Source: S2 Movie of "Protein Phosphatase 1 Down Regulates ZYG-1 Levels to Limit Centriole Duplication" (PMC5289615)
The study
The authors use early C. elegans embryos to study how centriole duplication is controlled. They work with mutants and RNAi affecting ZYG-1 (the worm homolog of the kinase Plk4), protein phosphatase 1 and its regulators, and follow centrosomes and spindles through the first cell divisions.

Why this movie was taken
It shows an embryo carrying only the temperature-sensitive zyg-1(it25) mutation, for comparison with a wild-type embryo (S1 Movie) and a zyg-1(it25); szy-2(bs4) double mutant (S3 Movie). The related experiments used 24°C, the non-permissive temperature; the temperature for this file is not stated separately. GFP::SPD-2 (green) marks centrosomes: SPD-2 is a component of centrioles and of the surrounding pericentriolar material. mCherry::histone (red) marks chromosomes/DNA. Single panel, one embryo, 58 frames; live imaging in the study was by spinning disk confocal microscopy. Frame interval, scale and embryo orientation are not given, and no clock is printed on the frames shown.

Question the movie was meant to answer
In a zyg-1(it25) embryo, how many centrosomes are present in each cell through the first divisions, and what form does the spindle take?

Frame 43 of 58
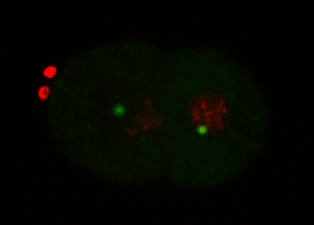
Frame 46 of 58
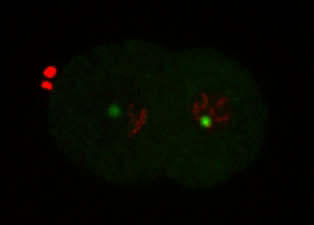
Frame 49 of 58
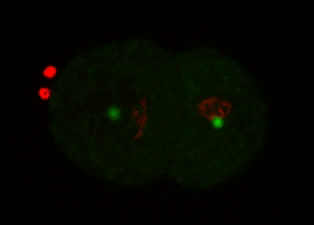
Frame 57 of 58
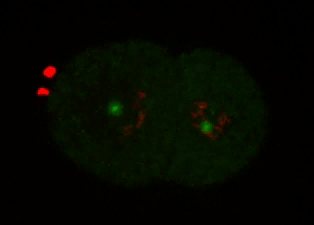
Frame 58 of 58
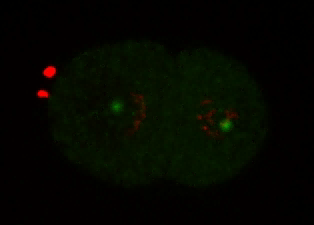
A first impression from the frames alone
P1's centrosome keeps reappearing near one posterior site, as if switching between two positions. In the frames, P1's GFP::SPD-2 focus is posterior-lateral at frame 41 and on the anterior-lateral side of the nucleus at frames 43-44. It then stays mostly central, but is far posterior at frames 54 and 58. The positions at frames 41, 54 and 58 lie at nearly the same place along the long axis, with more central positions in between (frames 53 and 56-57). The chromosome clumps barely follow. Inference: a lone aster may switch between posterior cortical pulling and the anterior cortical site or chromosome-bound pull that P1 normally uses to rotate its centrosomes. The rival reading is two centrosomes at different depths, imaged alternately. That would weaken the main result for P1, because a spindle tilted in depth could also show its chromosomes as a ring or clumps. The absence of anaphase and of two foci in any frame favours a single centrosome.

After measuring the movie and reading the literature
Lone centrosome makes large jumps in P1
In the single embryo filmed, the posterior cell's only centrosome makes four large one-frame jumps, but it does not switch between two fixed places; its spindle is probably tilted in depth, and why it jumps is untested.

In the two-cell C. elegans embryo, P1 normally turns its two centrosomes onto the long axis before dividing. In a zyg-1 mutant it has only one centrosome and builds a one-poled spindle. The first reader proposed that this lone centrosome switches between two positions.

What can be said rests on one cell in one embryo. It cannot show a cause: there is no depth information, no microtubule marker and no other movie of this mutant.

The jumps are real. In 4 of 16 steps the focus moves 20-30 px, while the other 12 are under 10 px and the AB centrosome never exceeds 12 px. The embryo does not shift.

Switching between two sites is not supported. Of three posterior frames cited, frame 41 belongs to a long posterior stay that was already ending. The two later excursions are about 13 px apart. A single cluster fits the positions as well as two, though 16 points give little power.

Two centrosomes seen in turn is unlikely. The vacated site is empty at 4 of 4 jumps, brightness changes smoothly, and the paper records no first-round duplication in this mutant. P1 brightness nearly halves by the end, which is unexplained, and a faint speck near the nucleus is unidentified.

The spindle in P1 is probably tilted in depth. After nuclear breakdown the pole appears closer to the chromosomes than AB's ever does in 13 of 13 frames, and the chromatin is broader than AB's plate in 11 of 13, although its aspect ratio exceeds AB's in only 6 of 13. A genuinely shorter P1 half-spindle would also fit.

Whether swivelling of that spindle causes the jumps is open. It predicts narrower chromatin when the pole is farther away, and this was not found (Spearman -0.20, p = 0.51). One excursion, frame 54, fits; the other, frame 58, does not. Looser rocking of the pole is almost as likely.

Large P1 centrosome moves are not special to this mutant state. In S3 a P1 pole moves 17-21 px per frame, and in S6 the pair swings from axial to transverse and back.

The source paper reports monopolar spindles; no passage, figure or supplement examined describes their movement. The nearest paper opened films the same kind of cell to time mitosis. What remains new is a small description of one cell. Full-depth tracking of many lone P1 centrosomes, with and without cortical pulling, would decide.

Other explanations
1. Switching of the lone aster between posterior cortical pull and an anterior or chromosome-bound site (first reader): about 12%. For: 2 brief posterior excursions, chromatin moving less than the pole. Against: frame 41 is no return, only 2 excursions 13 px apart, two positions not favoured. Needed tests (3D tracking, GPR-1/2 or LIN-5 depletion) cannot be run here.

2. Rocking or wandering of the pole relative to chromatin, without discrete sites and not a rigid swivel: about 40% for the late jumps. For: no link between pole distance and chromatin shape; frame 58 shows a shifted pole with chromatin still broad; in S6 the P1 pair also rocks, axial to transverse and back. Against: does not by itself explain the consistently short projected distance.

3. Two centrosomes at different depths imaged in turn: about 3%. For: whether S2 is one plane or a projection is not stated. Against: vacated sites empty in 4 of 4 jumps; brightness declines smoothly across frames 53-58 (8419, 7231, 5955, 6271, 5555, 5550) with width 9-10 px; zyg-1(it25) shows 0% first-round duplication in >50 and 20 events. The near-halving of P1 SPD-2 over frames 51-58, without a matching AB trend, is unexplained and could include movement out of focus.

4. Drift, splice or compression: below 1%.

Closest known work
Nearest opened: PMC13104992: zyg-1(RNAi) two-cell embryos with one centrosome and a monopolar spindle, filmed to time mitosis in AB and P1. Same: lone-centrosome P1 in mitosis. Different: timing measured; no pole tracking in the passages read. Left as new: only the description of one P1 pole's jumps in one embryo.
PMC5278433 (opened): zyg-1(it25) at 24 C gives monopolar spindles at second mitosis; scored for bipolarity, not movement.
PMC10627822 (opened): centrosome movement and spacing in control and enucleated embryos; pairs, not a lone pole.
PMC6406873 (opened): review of spindle orientation, including the normal P1 axis; no lone-centrosome case in the passages read.
PMC6214656, PMC5053539 (search openings only, not opened): general LIN-5/GPR-1/2/dynein cortical pulling.
The original zyg-1 and P1-rotation papers were not found in the searches, so absence of earlier tracking is not established.

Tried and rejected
Two-position test by gap statistic and mixture model: not supported, low power. Second focus at vacated sites: none in 4 of 4; faint perinuclear speck unresolved. Rigid swivel test by pole distance versus chromatin shape: no support at three thresholds or in the earlier version. The earlier AB/P1 comparison included frames 43-45, before P1 nuclear breakdown, and chromatin overlapping the pole; it was redone without them. S1 as control: too coarse. S6 repeats each image 3-4 times, so only distinct images were compared.

